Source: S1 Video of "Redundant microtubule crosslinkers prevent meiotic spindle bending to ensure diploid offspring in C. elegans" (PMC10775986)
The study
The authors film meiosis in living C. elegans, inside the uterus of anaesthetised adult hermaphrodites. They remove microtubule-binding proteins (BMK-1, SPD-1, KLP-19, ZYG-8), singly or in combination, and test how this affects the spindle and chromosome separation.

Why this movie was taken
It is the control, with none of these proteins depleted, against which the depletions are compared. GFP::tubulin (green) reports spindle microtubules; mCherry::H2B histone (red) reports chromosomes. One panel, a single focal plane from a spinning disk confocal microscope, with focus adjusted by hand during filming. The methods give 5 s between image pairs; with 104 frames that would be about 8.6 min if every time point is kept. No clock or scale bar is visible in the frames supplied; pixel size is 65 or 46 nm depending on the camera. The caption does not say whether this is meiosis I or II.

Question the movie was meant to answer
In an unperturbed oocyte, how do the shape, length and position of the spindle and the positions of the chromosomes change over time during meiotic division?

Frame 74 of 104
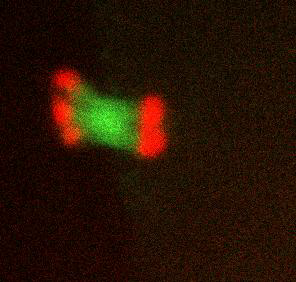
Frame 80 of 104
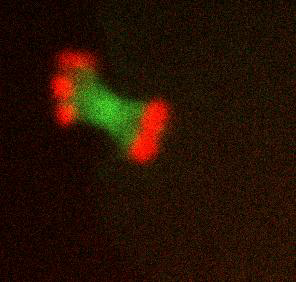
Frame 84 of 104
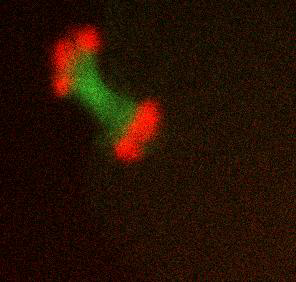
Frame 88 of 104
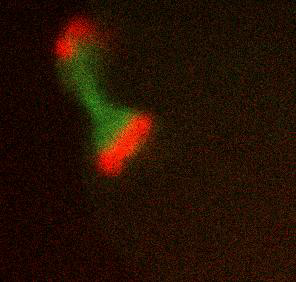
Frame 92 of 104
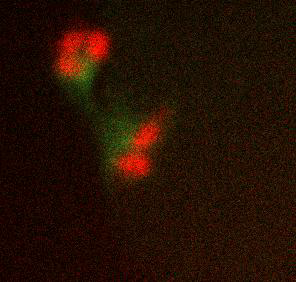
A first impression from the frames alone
The late midzone bends into a curved stalk although all four crosslinkers and motors are present. Seen: a straight midzone block (57-68) skews from about frame 71, then curves while it narrows (80-89). By 88-89 the outer part of the stalk runs at a clear angle to the inner funnel, which stays square to the inner chromosome bar. Both sets turn, so the array still couples them. Inference: a slender bundle that still elongates between two confined ends could buckle, or an unevenly closing furrow could push it sideways. This matters because the control sets the baseline for spindle straightness: bending after depletion could be an early or exaggerated form of something that normally starts only once the midzone is thin. One control and possible tilt in depth limit confidence.

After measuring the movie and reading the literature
One normal egg spindle bends before it vanishes
In one undisturbed worm egg, the thin bundle of fibres between the two separating chromosome sets tilts and then bends while it crosses the egg's edge; the paper's own figure shows this, although its text calls control spindles straight, and what causes the bend is untested.

What could not be tested comes first. There is one control movie, one focal plane and no membrane, ring or eggshell marker, and all calls are used; the cause of the bend is untested, and further printed controls (Figs 4B, 6C) were not viewed.

The bend itself is real in 1 of 1 control movies. The anaphase B centreline is straight within scatter through frame 78 (-0.6 ± 7.6 deg, range -20 to +16) and has one sign in 7 of 7 frames from 83 to 89, outside that range in 6 of 6 frames from 84. The stalk is then about 19-25 px wide. Three of these frames, 84-86, have both chromosome sets in focus; the larger values at 87-89 coincide with a focus change. The earlier change from about frame 71 is skew and tilt. Both chromosome bars turn with the stalk, so the sets remain coupled.

The cytoplasmic haze reveals the oocyte edge, and the stalk crosses it as it bends. The outer set makes almost no outward progress in the image while the separation nearly doubles, and from frame 78 to 86 the inner set moves outward, so a longer spindle has less horizontal room. The simplest account is that an obstructed outer end slides sideways and the spindle tilts and bends at its exit. Several measurements weaken this. The edge moves out below the spindle but in above it, so it tilts by about 15 deg and accounts for part of the apparent rotation; the edge also drifts in the image earlier, so a fixed wall is not proved. Furrow asymmetry, buckling and local shear from movement remain possible.

The other movies do not settle it. A clear bend occurs in 2 of 5 depletion movies opened. Myosin-depleted S4 is straight on average to frame 90, but its faint late stalk bends weakly in 6 of 6 even frames, with poor fits, so it is not clean support for a myosin cause.

The source paper prints the event. Fig 1E appears to be this oocyte, bent at 200-250 s, and the Fig 2F 'normal' thumbnail looks like it too, yet the text says controls elongate straight and all ten are scored normal. The other control series I saw, Fig 2B, looks straight to 200 s, so 1 of 2. This does not contradict the main result: mutants fold into a U, whereas this oocyte completes extrusion. The nearest known paper is this one; PMC7571700 and PMC10569601 do not describe the bend in the passages read. What is left is a small measured caveat to the word 'straight'.

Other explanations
1. Uneven or oblique furrow closure (18%). For: the bend lies near the edge crossing, the edge tilts at the same time, and the paper reports myosin dependence in mutants. Against: no ring marker, no direct sign of asymmetric ingression. Not excluded.
2. Compressive buckling of a slender bundle, the reader's first idea (17%). For: bend grows as the stalk thins, S5 is curved, S4's thin stalk bends weakly late (6 of 6 even frames 90-100). Against: much of the shortening of room is taken up by rotation; S4 at 64-88 is long (up to about 190 px), thin and straight on average. S4 lacks myosin and two crosslinkers and is at 25 C, so it is not a matched test. Overlaps with the favoured account.
3. Imaging or motion (10%): z-tilt, focus change, worm movement, sectioning of an asymmetric bundle. Rigid motion and tilt cannot curve a rod, and 84-86 are in focus, but a local shear from body movement during 78-86 is possible, given that the edge moves in opposite directions above and below.
4. Cortical dynein pulling both poles, the paper's suggestion for mutant bending (5%). For: the inner set does move outward. Against: nearby edge moves with it. Weak test.

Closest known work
PMC10775986 (opened, passages): nearest; the same movie. Reports myosin-dependent U-shaped bending after double crosslinker depletion, and prints this control. Left as new: only the measurement that one control, called straight, bends by about 24-30 deg in focus from about frame 84, before normal extrusion.
PMC7571700 (opened, passages): control polar-body ring ingresses between chromosomes; ring-to-tube conversion with anillin; no control midzone bend in the passages returned.
PMC10569601 (opened, passages): cortical actomyosin and microtubule stiffness during polar-body extrusion; eggshell rigidity left for later study; no midzone bend in the passages returned.
PMC1635065 (abstract opening only): eggshell required for polar-body extrusion. PMC6168559, PMC3179692 (abstract openings only): mouse anaphase spindle and cortical protrusion; different geometry. Dorn 2010 and Fabritius 2011 seen only as references.

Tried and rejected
First tracker gave false bends of 25-31 deg at frames 60 and 64-66 from its end slice leaking along the inner bar; replaced by a middle-half quadratic fit. Tracking failed in S2 (after frame 60, and with split bundles before), at the end of S9 and after frame 94 of S5; unused. No eggshell visible in background averages. I dropped my earlier statements that the cortex simply swings outward, that the inner set keeps a fixed distance, and that S4 stays straight throughout, because checks do not support them. Searches 31-33, 36 and 37 found no report of control midzone bending, in open titles and abstract openings only.

